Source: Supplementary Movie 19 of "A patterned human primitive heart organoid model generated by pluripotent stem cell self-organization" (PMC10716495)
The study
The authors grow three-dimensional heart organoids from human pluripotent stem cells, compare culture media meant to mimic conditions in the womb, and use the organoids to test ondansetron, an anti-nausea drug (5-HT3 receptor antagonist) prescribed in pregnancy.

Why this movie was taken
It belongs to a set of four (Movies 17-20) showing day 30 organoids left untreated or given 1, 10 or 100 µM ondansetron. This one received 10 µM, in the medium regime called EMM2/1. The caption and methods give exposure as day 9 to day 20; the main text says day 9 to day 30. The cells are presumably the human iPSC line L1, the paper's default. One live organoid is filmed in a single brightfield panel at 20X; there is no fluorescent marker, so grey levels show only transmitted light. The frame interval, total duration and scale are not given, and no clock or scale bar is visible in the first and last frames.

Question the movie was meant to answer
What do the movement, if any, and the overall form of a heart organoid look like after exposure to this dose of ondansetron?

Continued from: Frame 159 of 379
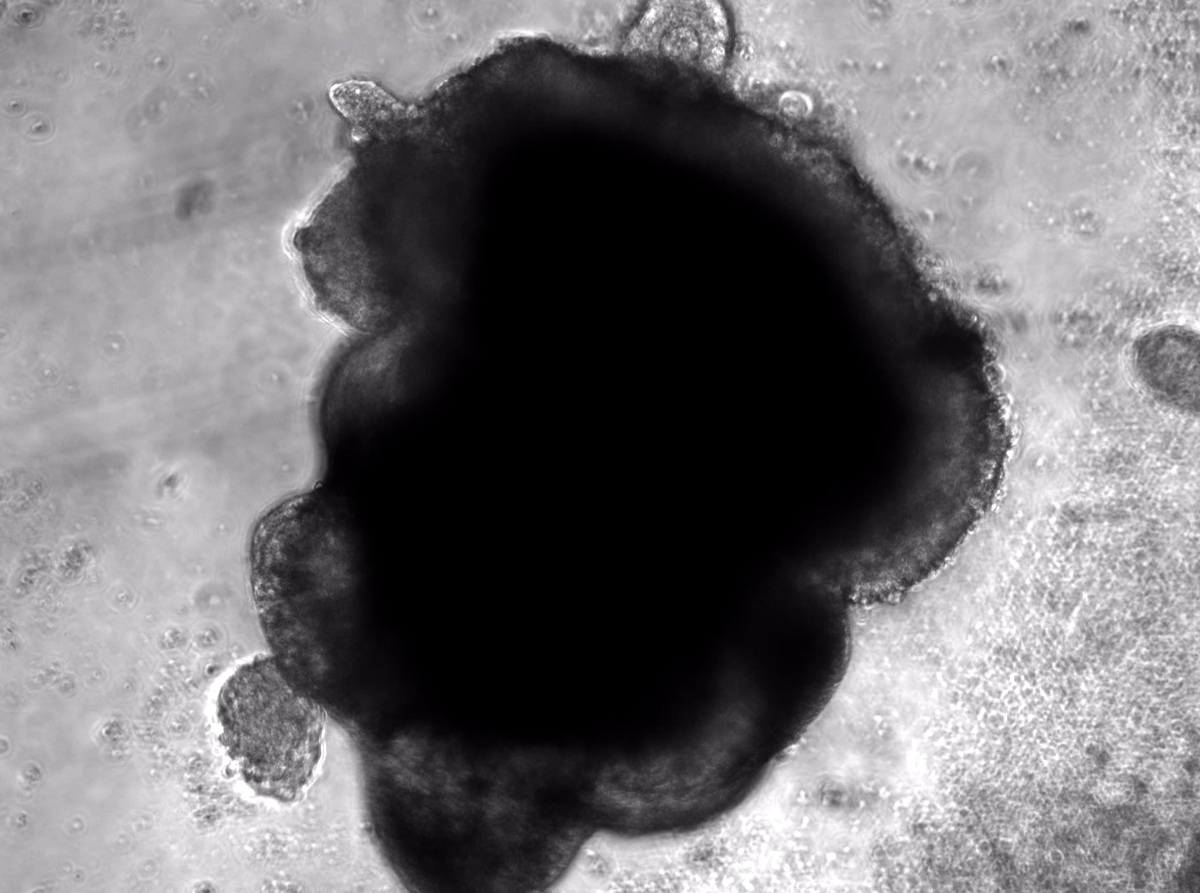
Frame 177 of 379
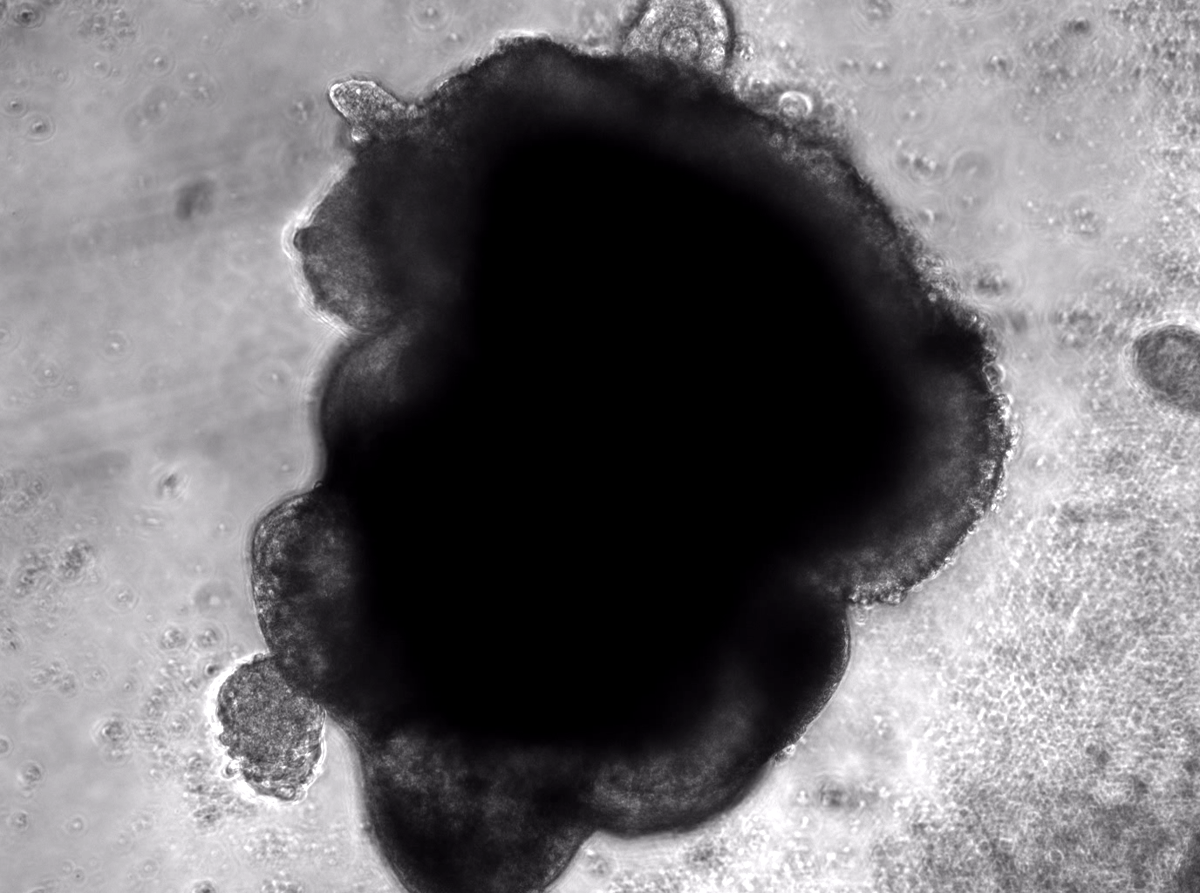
The organoid completes its seventh beat and returns to rest. At frame 162 the granular cluster is already sharp again but still sits close to its full displacement. It eases back through frame 165, when about 60% remains, and frame 168, when about a fifth remains, and is essentially settled by frame 171. Because the cluster regains its texture while still displaced, its streaking at frame 159 was probably motion during the fast upstroke rather than a loss of focus. The slower return fits cardiomyocytes clearing calcium, mainly into the sarcoplasmic reticulum and out through sodium-calcium exchange in other work, while stretched tissue recoils.

The beaded rim follows nearly the same course back as the cluster, so both edges probably report one relaxation deeper in the tissue. The tissue then stays still through frame 177, with no early extra beat. If the rhythm holds, the next contraction is due near frame 185.

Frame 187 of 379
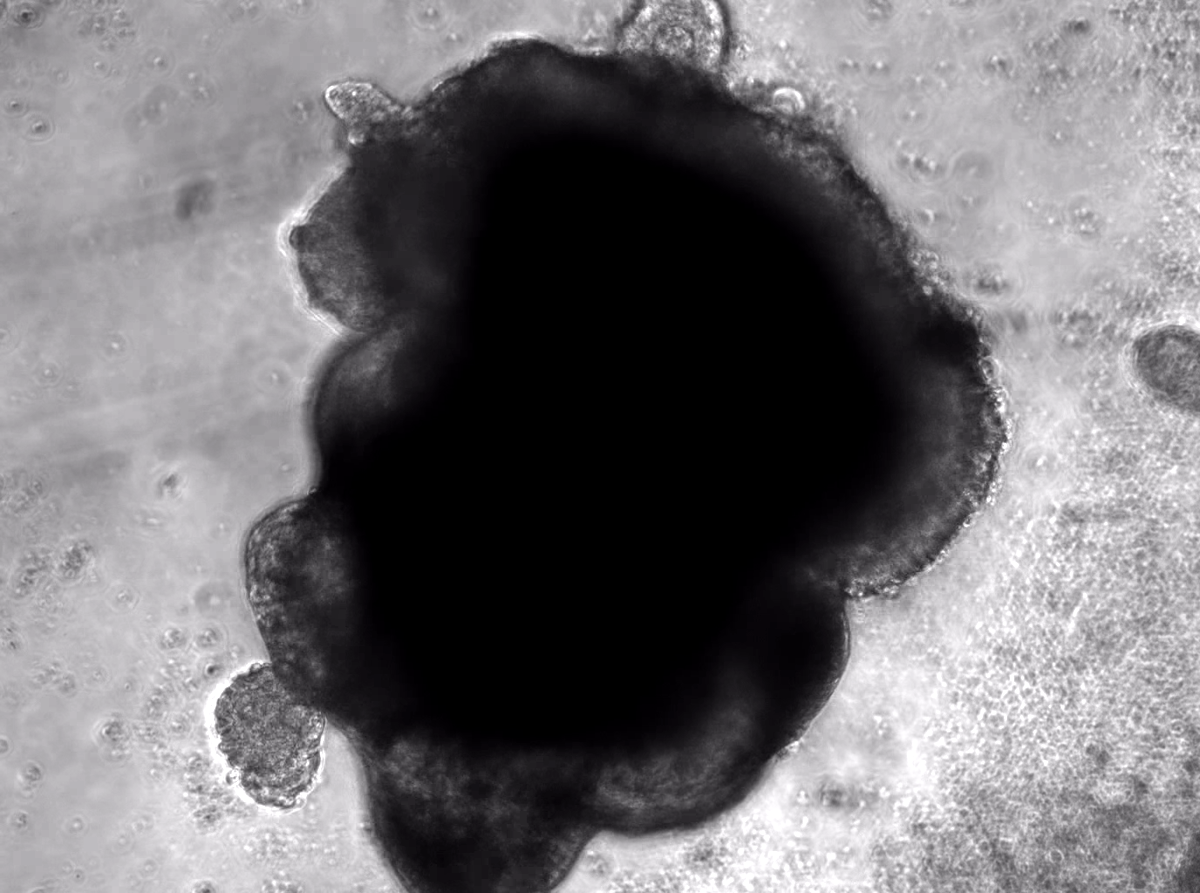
The organoid starts its eighth beat almost exactly when predicted: it is at rest through frame 184, and the granular cluster streaks at frame 185, about 26 frames after the previous onset. By frame 187 the cluster is sharp again but displaced, so most of the visible upstroke takes only two or three frames, as expected when coupled cardiomyocytes activate nearly together.

The upper buds and the beaded rim shift toward the cluster side, the cluster dips and the rim rises, while the lowest lobes swing the opposite way, away from the cluster side. The whole organoid thus turns by roughly 0.7 degrees about its middle. The lowest lobes lead: their swing is nearly complete at frame 185, when the rim has barely started, and has half recoiled by frame 187. Free debris stays put. Contraction running obliquely through the core, or pulling against a point held by the dish, could produce such a twist. Much of the edge motion is the organoid being carried as a unit, so edge displacement is a poor measure of contraction strength.

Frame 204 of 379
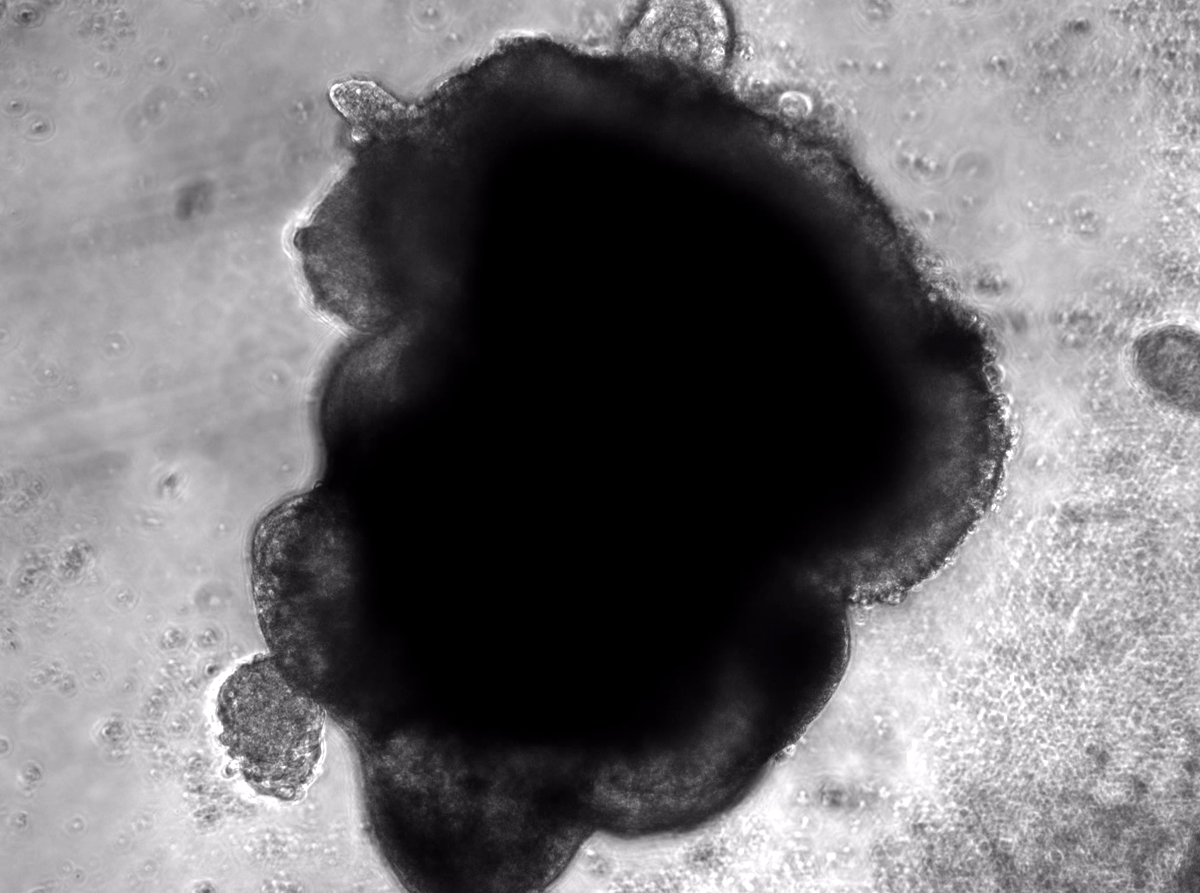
The organoid relaxes from its eighth beat and then rests. Its upper buds, cluster-side lobes and beaded rim drift back together away from the cluster side, while the granular cluster rises and the rim sinks. The return is not the upstroke simply played backwards: the sideways swing of the lowest lobes is largely over by frame 190, when the cluster and rim are still at about 70 to 90% of their displacement. The lower tissue therefore leads both the contraction and the recoil.

About a quarter to a third of the displacement remains at frame 193 and about a tenth at frame 195, and there is no obvious further movement from about frame 200 to 204. After an upstroke of two or three frames, this slower return again fits calcium clearance and sarcomere relaxation, with elastic recoil and perhaps the organoid's own weight helping it settle. The quiet phase shows no extra beat, so the dominant pacemaker group is probably in slow depolarisation. At the established spacing, the next beat is due near frame 210.

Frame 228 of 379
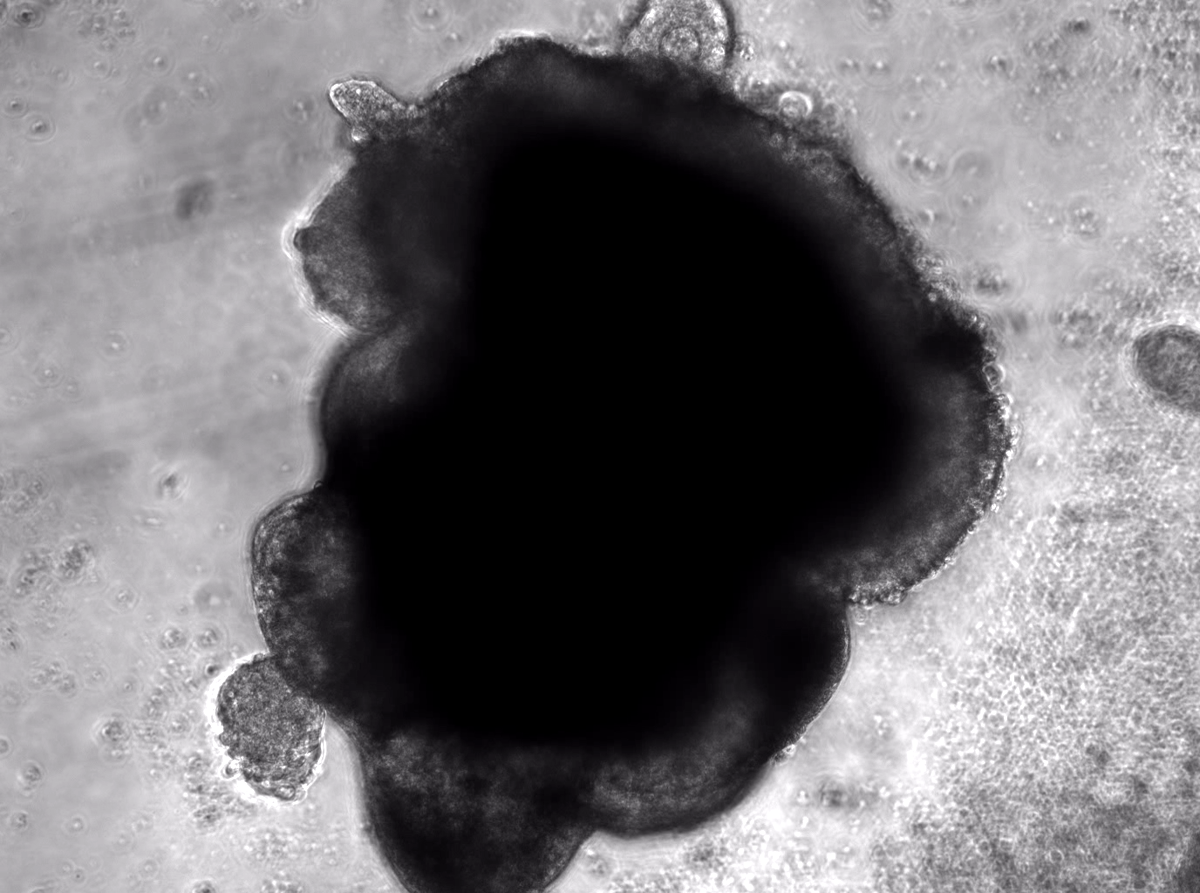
The organoid beats a ninth time, again on schedule. It is at rest through frame 209 and starts at frame 210. By frame 212 the beaded rim has shifted toward the cluster side and risen, and the granular cluster has dipped, repeating the rocking seen before. About 70 to 80% of the displacement remains at frame 216, about half at frame 218 and little more than a tenth at frame 220. The organoid is settled by about frame 225 and rests through frame 228.

The spacing is still about 25 frames, and the same pacemaker group probably leads each beat. In other stem-cell-derived cardiomyocytes, such automaticity comes from coupled membrane and calcium clocks, including the HCN channel current and rhythmic calcium release from internal stores [PMC13466060, PMC8245366]; this movie cannot separate the two. Visible movement fills roughly half of each cycle and rest the remainder. That proportion holds whatever the frame interval, but only the untreated organoid could show whether ondansetron altered it.

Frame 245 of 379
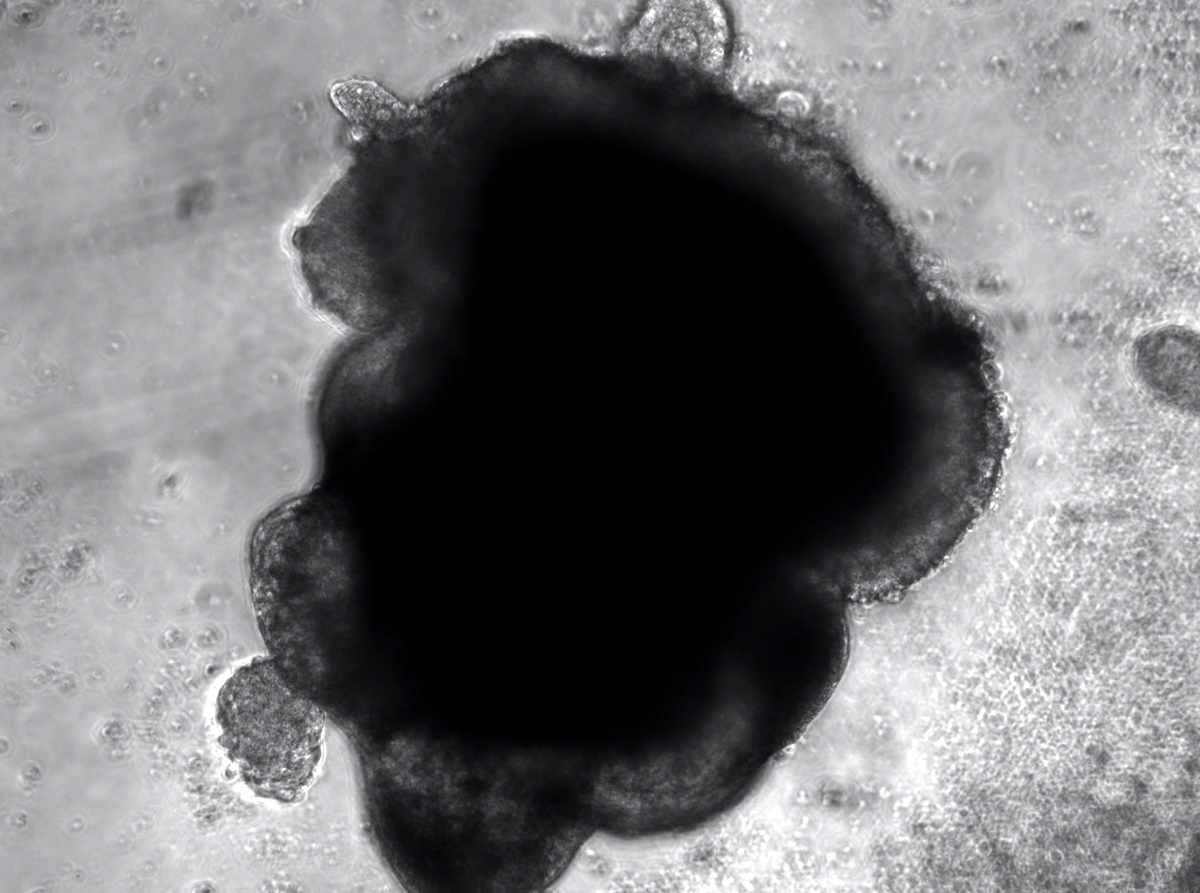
The organoid beats a tenth time, again on schedule, and is still relaxing at frame 245. It rests through frame 235 and starts at frame 236. By frame 237 the cluster-side lobes and beaded rim have shifted toward the cluster side, and the granular cluster has dipped almost fully but is sharp, so the fastest part of the upstroke is over. The tissue then eases back through frames 239 and 242. At frame 245 about a quarter to a third of the displacement remains on both sides.

The last three cycles are about 25 to 26 frames each, with no drift in rhythm. Every beat so far moves the cluster by the same amount to within a few per cent, with no sign of alternating strong and weak beats. This suggests that the sarcoplasmic reticulum refills with calcium during each rest, although edge movement measures force poorly. A steady rhythm shows that pacing and coupling work in this organoid, but not whether ondansetron changed their rate.

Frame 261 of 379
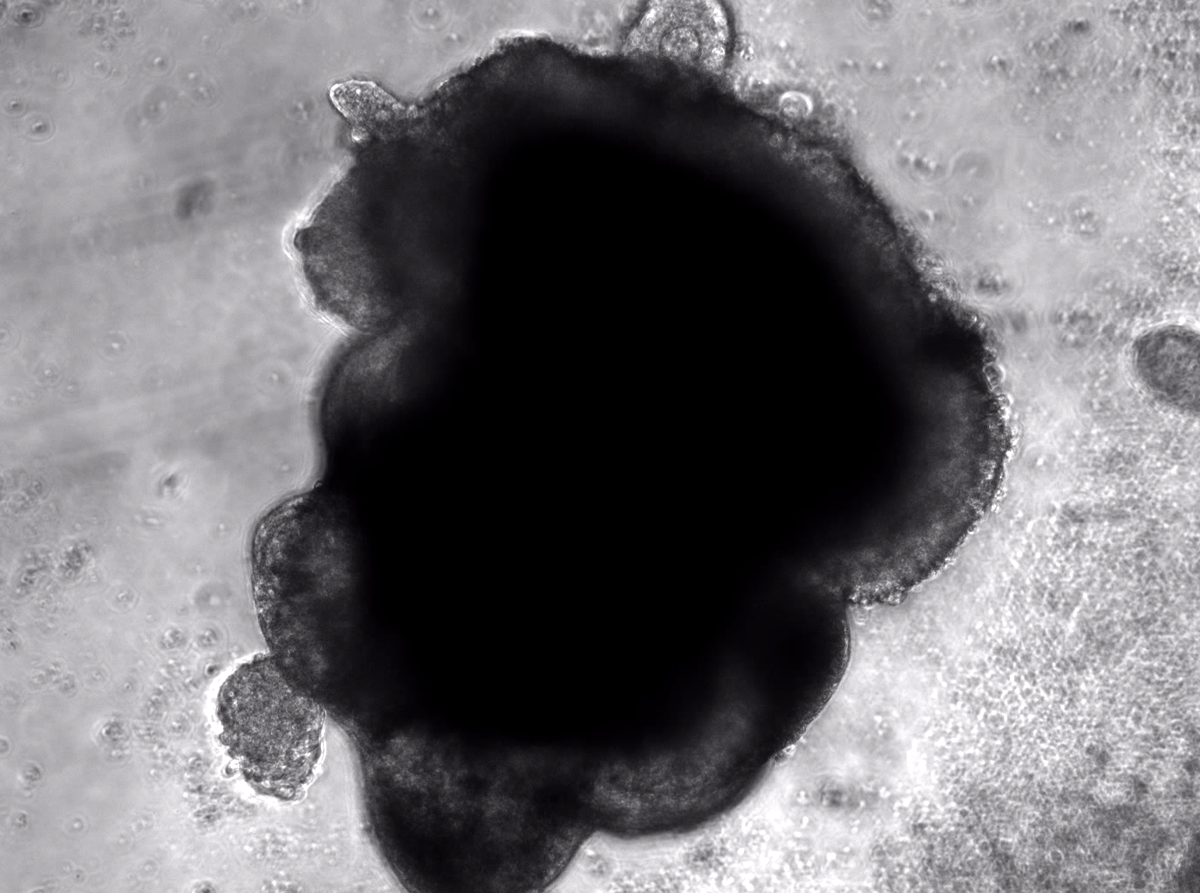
The organoid finishes relaxing from its tenth beat and then rests through frame 261. Its cluster-side lobes and beaded rim ease the last part of the way back and the granular cluster rises; less than a tenth of the displacement remains at frame 248 and almost none by frame 250. This slow tail fits the end of calcium clearance and sarcomere relaxation, with passive tissue recoil.

The cluster stays sharp and in place through frame 261, so the eleventh beat has not visibly begun. With the last onset at frame 236, a 25- to 26-frame cycle puts the next at about 261 to 262, so this is not yet a delay. The leading pacemaker cells are probably near the end of slow depolarisation, while the other cardiomyocytes await their signal. No extra twitch interrupts the rest, so the visible tissue gives no sign of premature beats, such as those afterdepolarisations can trigger when hERG is blocked; electrical changes too small to move the edge would go unseen.

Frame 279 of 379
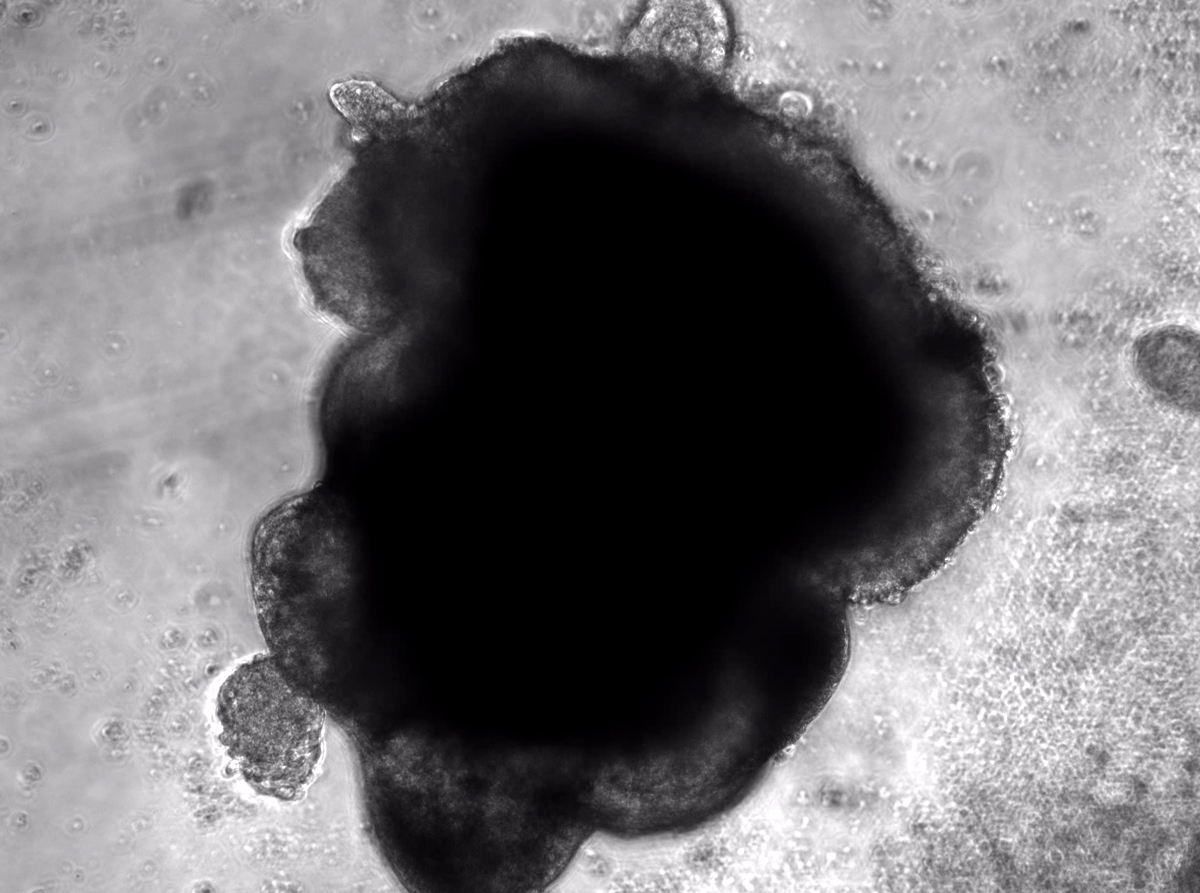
The organoid beats an eleventh time, within the predicted window. Onset is at frame 262. By frame 264 the granular cluster has dipped fully and the beaded rim and its dark patch have risen and moved toward the cluster side, as in earlier beats. Some 65 to 80% of that displacement remains at frame 267, about 30% at frame 270 and less than a tenth at frame 273; the tissue is still from about frame 276 through frame 279, so a quick contraction is again followed by slower relaxation.

The three cycles since the onset near frame 185 average about 26 frames, close to the earlier spacing, so there is no clear slowing. Such regularity fits one leading group of cardiomyocytes capturing its neighbours through gap junctions. In other cardiac tissue, the fastest pacemaker excites slower ones before they can fire on their own; that probably happens here too, although the activation site is hidden. The next beat is due near frames 287 to 288.

